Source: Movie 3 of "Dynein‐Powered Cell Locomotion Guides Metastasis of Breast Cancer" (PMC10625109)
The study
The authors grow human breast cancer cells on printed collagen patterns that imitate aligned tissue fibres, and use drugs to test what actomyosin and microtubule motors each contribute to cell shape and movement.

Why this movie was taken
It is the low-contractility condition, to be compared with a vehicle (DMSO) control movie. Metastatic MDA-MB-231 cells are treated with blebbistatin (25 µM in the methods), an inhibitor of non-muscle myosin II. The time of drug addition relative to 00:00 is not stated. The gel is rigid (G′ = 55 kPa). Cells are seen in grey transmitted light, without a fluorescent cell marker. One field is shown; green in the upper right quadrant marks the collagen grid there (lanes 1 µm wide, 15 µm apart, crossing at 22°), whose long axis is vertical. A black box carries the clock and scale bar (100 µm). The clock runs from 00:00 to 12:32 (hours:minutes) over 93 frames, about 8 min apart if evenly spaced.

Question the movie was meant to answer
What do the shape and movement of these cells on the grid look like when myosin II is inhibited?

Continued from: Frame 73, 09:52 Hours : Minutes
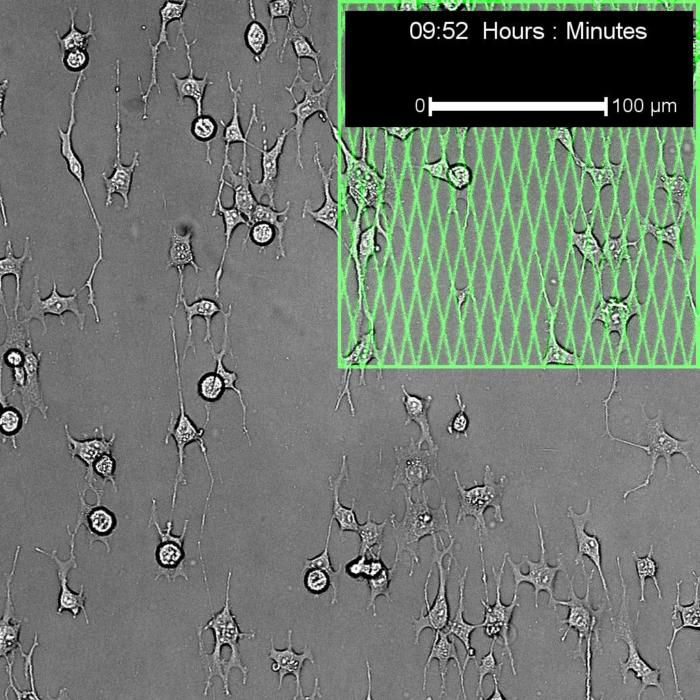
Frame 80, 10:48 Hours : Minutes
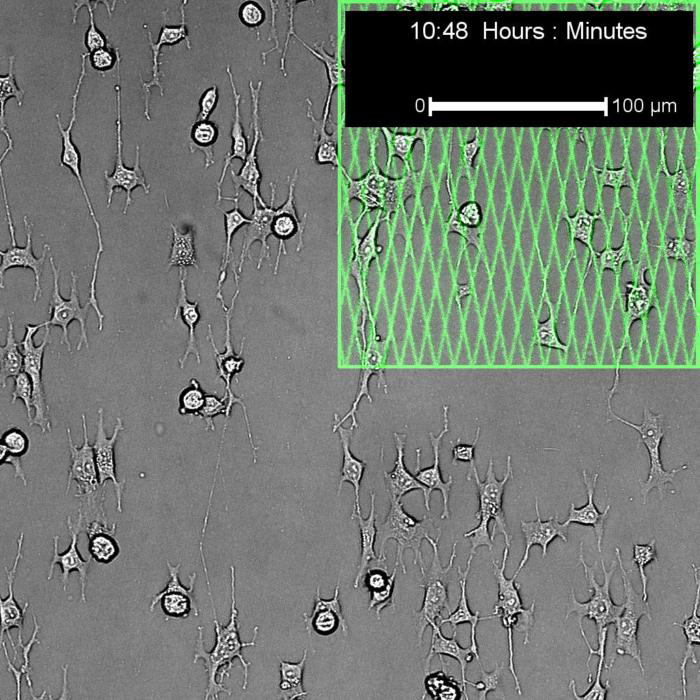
Some cells are completing the shape changes of division under blebbistatin, while others stay round. Left of the grid, the sphere beside the long tether, round since about 03:00, elongates obliquely by 10:08. By 10:24 it has probably become two irregular bodies on either side of its spread neighbour; the lower one then begins to flatten. Partial myosin inhibition, or daughters crawling apart, could allow this after seven hours. The upper of the two stacked far-left bodies also respreads, strengthening that division reading. At left, by contrast, a cell round for about five hours beside a spread partner flattens by 10:16 into what looks like one cell, with no cleavage seen: failed cytokinesis or simple re-adhesion. In the lower trio, the sphere that did not lobe shows a clear bar, favouring chromosomes and possibly mitotic delay.

Rounding continues: a spindle cell loses its long upper process by 10:24, shifts up about 15 µm, then absorbs its lower process into a near-sphere by 10:40. Adhesion loss and elastic recoil probably start this, with swelling or residual myosin II completing it. Several rounded cells move 15–28 µm together with attached spread cells, so they are probably towed rather than crawling.

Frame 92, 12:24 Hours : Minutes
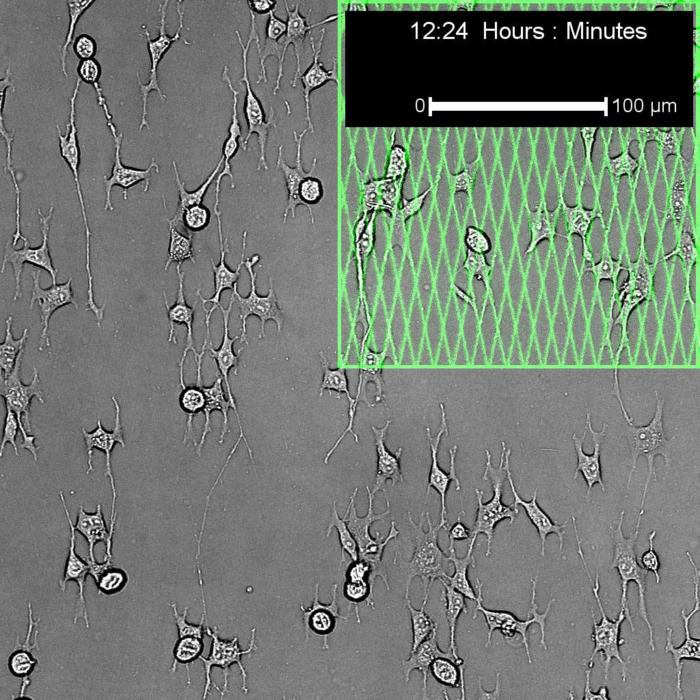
Prolonged rounding is giving way to cleavage-like shapes in some cells, but separation remains unreliable under blebbistatin. In the lower trio, the cell that lobed at 09:44 becomes two stacked lobes by 10:56 and remains so at 12:24. At the bottom edge, a cell lobed by 10:40 becomes two round bodies by about 11:04; one respreads by about 11:52 while the other stays round, a division-like exit. At upper left, the long-lasting sphere now touches a second round body about 13 µm across, but its flattened partner has disappeared as a spread cell, so partner rounding is likelier than division. The sphere below the left pair stretches obliquely to about 20 µm by 12:08, then shortens without cleaving. Weak furrowing by residual myosin II could explain this, as could pulling by attached neighbours. Others stay round, and a lower-left spindle joins them by 11:04.

Towing gains support: left of the grid, a sphere descends about 46 µm, steadily, with its armed partner, whose adhesions probably provide the traction. Two side-by-side cells at left part: one descends about 35 µm, while the other stays put, its lower process drawn out to roughly 65 µm. Rear release is still slow.

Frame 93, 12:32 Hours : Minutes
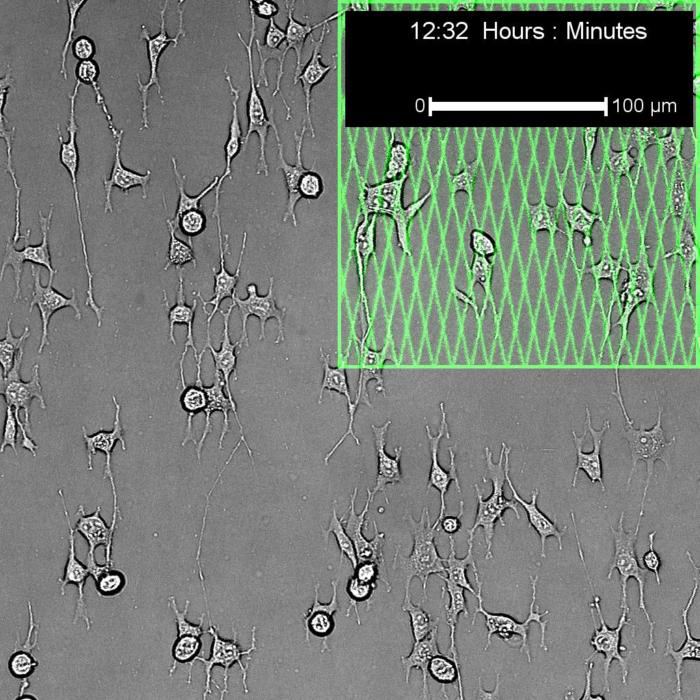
Rear release at the end of the movie still depends on single anchors failing, and three processes give way within these 8 minutes. At lower right, a multi-armed cell's roughly 45 µm upper process breaks: the far 30 µm stays on the substrate as a thin strand, while the cell's end recoils to a beaded stub. The adhesions out there evidently outlasted the process itself, and released membrane and cytoskeletal tension probably gathered into the bead. Left of the grid, a cell draws its bead-tipped upper process in by about 15 µm, and on the grid a tether between neighbours retracts to a bead. The long tether at lower left holds.

A small, armed cell near the bottom becomes a refractile sphere, so rounding continues. The lobed pair in the lower trio tilts but stays joined, and other spheres remain uncleaved.

With myosin II inhibited, protrusion and travel persist here, with long processes and slow, abrupt release; how far this departs from normal needs the DMSO movie.

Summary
MDA-MB-231 cells anchor along printed collagen lanes and move by protruding. Actin polymerisation probably drives their fronts, while myosin II normally tenses the cortex and helps release the rear. Under blebbistatin, mostly compact, lane-aligned cells at 00:00 became slender-armed, branched cells by 03:44, and many kept long processes to the end. Thin-process length per cell body rose from about 17 µm in the first 40 minutes to about 31 µm after 03:12. Cells still travelled: one covered about 65–70 µm between 03:44 and 05:04. Others stretched against pinned tails, one reaching nearly 120 µm by 06:40, and moved on when single anchors or tethers failed (07:20–07:36, 09:20, 12:32). Elastic recoil and residual myosin could both power these releases. Concave edges between anchors show that some tension remained.

Cells also rounded repeatedly, probably often for mitosis. Some formed lobes and respread as probable daughters (05:36–07:36, 07:36–09:04, 09:12–10:48), others respread without visible cleavage, and others stayed round for hours. About a dozen spheres were present at 12:32, against about five at the start.

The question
Largely answered for shape, partly for movement. With myosin II inhibited, cells remain aligned with the grid's long axis but become thin-armed and branched, often with processes of 40–120 µm. The DMSO movie, one field over 14 hours, starts with similar compact cells but shows no lasting gain in thin processes (about 12 µm per body at first, 5–16 µm later). Time in culture alone is therefore an unlikely cause, and myosin inhibition shortly before or at 00:00 is the likely one, though the addition time is unstated. Movement along the lanes continues but varies: some cells travel quickly, others stall between opposing processes, and rears release late, often abruptly. A crude displacement of cell bodies was similar in the two movies (about 2.0 against 1.7 µm per 8 minutes); persistence was not measured. Lengths follow the scale bar, by which the drawn lanes are only about 10 µm apart rather than 15, so absolute sizes could be underestimated.

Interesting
1. Prolonged rounding and uneven division. One sphere stays round from about 03:00 to 10:08 before forming two bodies, and the upper-left barred sphere from 05:52 to at least 11:20. Of 29 tracked round episodes, 10 lasted two hours or more, against 2 of 27 with DMSO. Weak cortical contraction could delay mitosis, since rounding depends on actomyosin as well as osmotic swelling (PMC7423972), while protrusive traction may help some cells furrow (modelled in PMC3343096). Moderate confidence: one field each, detection is imperfect, and stress or drug toxicity is an alternative, as blebbistatin is photosensitive and can aggregate above 10 µM (PMC4886532). Image histone and membrane markers, scoring mitotic duration and binucleation.

2. Rounded cells carried by spread partners. A sphere descends about 46 µm with its neighbour between 10:48 and 12:24. Adhesive links or uncut bridges may transmit traction. Fairly sure of joint movement, unsure of the link. Label cadherins and midbodies, and cut links by laser.

3. Anchors that outlast movement. The upper-left bipolar cell's lower end stays near one spot from 03:44 to 12:32, and a strand remains after rupture at 12:32. Slow adhesion turnover could convert travel into stretch. Moderate confidence; lane crossings or debris might pin it. Image paxillin and microtubules, and vary crossing spacing or FAK activity.

